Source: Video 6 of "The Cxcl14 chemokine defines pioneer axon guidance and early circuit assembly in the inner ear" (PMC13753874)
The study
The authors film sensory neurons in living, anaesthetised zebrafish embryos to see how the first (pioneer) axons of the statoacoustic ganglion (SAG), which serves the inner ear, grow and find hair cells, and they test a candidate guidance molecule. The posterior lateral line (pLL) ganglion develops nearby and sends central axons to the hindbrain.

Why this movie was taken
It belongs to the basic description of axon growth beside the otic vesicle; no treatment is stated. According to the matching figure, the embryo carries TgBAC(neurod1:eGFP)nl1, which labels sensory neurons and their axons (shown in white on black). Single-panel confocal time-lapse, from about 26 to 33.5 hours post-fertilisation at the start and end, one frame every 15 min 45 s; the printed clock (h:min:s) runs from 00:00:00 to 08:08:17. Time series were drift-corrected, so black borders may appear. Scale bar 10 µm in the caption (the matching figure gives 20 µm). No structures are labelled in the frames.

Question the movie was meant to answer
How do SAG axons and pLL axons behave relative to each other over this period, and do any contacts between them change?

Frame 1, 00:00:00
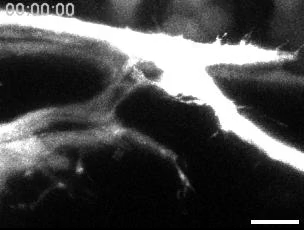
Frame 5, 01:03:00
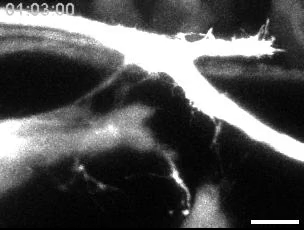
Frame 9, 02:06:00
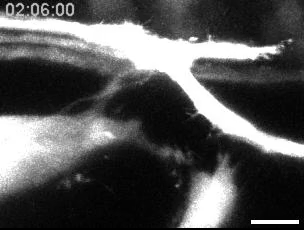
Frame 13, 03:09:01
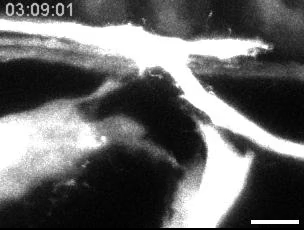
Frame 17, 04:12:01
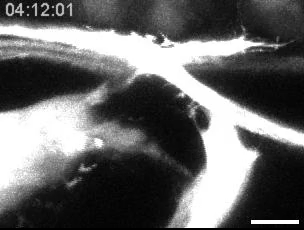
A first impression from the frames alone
The direct SAG-pLL link fades while an indirect posterior link is established. Seen: SAG central fibres reach the bright bundle at frame 1, split into thin strands by frame 5, regroup, fade by frame 20 and cannot be resolved at frame 32. Over the same hours the posterior SAG axon attaches to the group, which is itself joined to the trunk. Inference: the direct contact may be transient, with SAG-pLL association shifting to a posterior route. The order could also be coincidence, and the enlarging ganglion's glow could hide surviving central fibres.

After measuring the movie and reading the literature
Early ear–lateral line nerve contact fades; another persists
In the one zebrafish embryo filmed at this stage, the strands first linking the inner-ear ganglion to the neighbouring nerve bundle shorten and can no longer be told apart by about 8 h (already reported by the authors), while a second, more posterior strand reaches a neighbouring cell group and is still there at the end.

What could not be tested comes first. There is one embryo, one label and a saturated trunk. Separate labels, an unsaturated volume, a second embryo at this age and a cut of the posterior axon are missing. Fig. S1, the matching figure, could not be opened.

In the zebrafish head, the ganglion serving the inner ear (SAG) sends its first axons towards the posterior lateral line (pLL) bundle. The first reader proposed that a direct SAG-pLL link fades while an indirect posterior link takes over.

The direct link is real. In frame 1 strands cross from the SAG to the bright bundle; they split by frame 5 and regroup by frames 10-14. The brightness barrier they form dips to 42-46 during the split, reaches 81-101 in most of frames 10-16, falls to 53 at frame 18, recovers to 68-90 in frames 20-28 and ends at 58-72. So the signal does not disappear. What declines is contrast with the neighbouring gap: 79 against 12 in frame 1, 69 against 24 in frame 20, 58 against 49 in frame 32. The SAG lobe meanwhile advances and the link shortens. A distinct strand is lost at about frames 28-32, not frame 20. With saturated area doubled and background tripled, detachment cannot be told from burial.

The posterior strand is also seen. An SAG axon tip free in frames 1-3 becomes a bridge, by about frame 14, to a labelled group that rose from below and joined the trunk. It is still visible in frame 32, with a second thin strand in frames 31-32. Its barrier rises from 8-12 to 91-112, but relative to the dark background it falls after frame 21, so part of the rise is glow.

The hand-over is not supported. The two links coexist for about three hours, and the posterior axon was growing while the direct link was strong. The group may not be pLL.

No other embryo tests this: 0 of 5 movies opened. Video 3 looks like the same embryo five frames earlier (by eye; automatic matching failed). Video 2 shows the link to its end; Videos 1, 4 and 5 stop too early.

The paper already reports the core in its text, Video 6 legend and Fig. S1 legend: SAG-pLL contacts disassemble by 33.5 hpf, and last longer in cxcl14 crispants. The passages read do not mention the remaining posterior bridge.

Verdict: partly confirmed. Transient contact is published; cause is untested. The lasting posterior bridge, in one of one embryo, is the only part worth following up.

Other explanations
Rivals (a) and (b) concern how the direct link is lost, (d) and (e) what the posterior strand is, so the figures overlap and do not sum to 1; they are judgements.
(a) The direct link survives, hidden by glow; about 40%. For: barrier stays 58-72 to the end, saturated area doubles, gap narrows to a few pixels. Against: no discrete peak over the flanks in frames 30-32.
(b) The strands are absorbed as neuroblasts crawl along them; about 30%, overlapping with (a). For: the paper describes such crawling and the lobe advances. Against: no single-cell label here.
(c) Causal shift from the direct to a posterior route; about 7%. For: order of events only. Against: about 3 h of coexistence.
(d) The posterior group is another ganglion (glossopharyngeal or middle lateral line; suggested from general anatomy, untested), so contact 2 is not SAG-pLL; about 55%. For: it arrives as a separate body and only then extends processes to the trunk. Against: it merges with the trunk; no marker.
(e) The posterior strand only crosses the group in projection; about 30%. For: 2D view. Against: it ends at the group border in the sampled frames from about 14 to 32.
(f) Bleaching or overall focus loss; <5%: background and saturated area rise.

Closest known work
Nearest: PMC13753874 (opened, in part): the same movie; reports loss of SAG-pLL contacts by 33.5 hpf. What is left as possibly new: in 1 of 1 embryo, a posterior strand is still joined to a labelled group continuous with the trunk in the last frame. This is subject to the unseen Fig. S1.
PMC10651105 (opened at passages): SAG pioneer neurons guide neuroblasts and are needed for the posterior lobe. Supports lobe growth; the passages returned do not describe SAG-pLL contacts.
PMC3170370 and PMC6415755 (search openings only, checks, not opened): epibranchial ganglion assembly and epibranchial sensory circuits in zebrafish; leads on what the rising group could be, not tests.

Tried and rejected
Automatic matching of Video 3 to Video 6: best scores close and mostly not at the 5-frame offset; a check printed nothing. The same-embryo claim rests on side-by-side frames and is a judgement by eye. Barrier in Video 3: usable for the equivalents of main frames 1-15 (24-65, ratios 6-15, same dip at frames 5-7); later seeds fell on bright tissue, so late values are discarded and Video 3 does not test the loss. The minimax path wandered off the link in main frames 13 and 31. Bleaching and repeated frames rejected. Dating the posterior attachment by its barrier rejected (frame 5 exceeds frame 14). Searches gave no closer report.

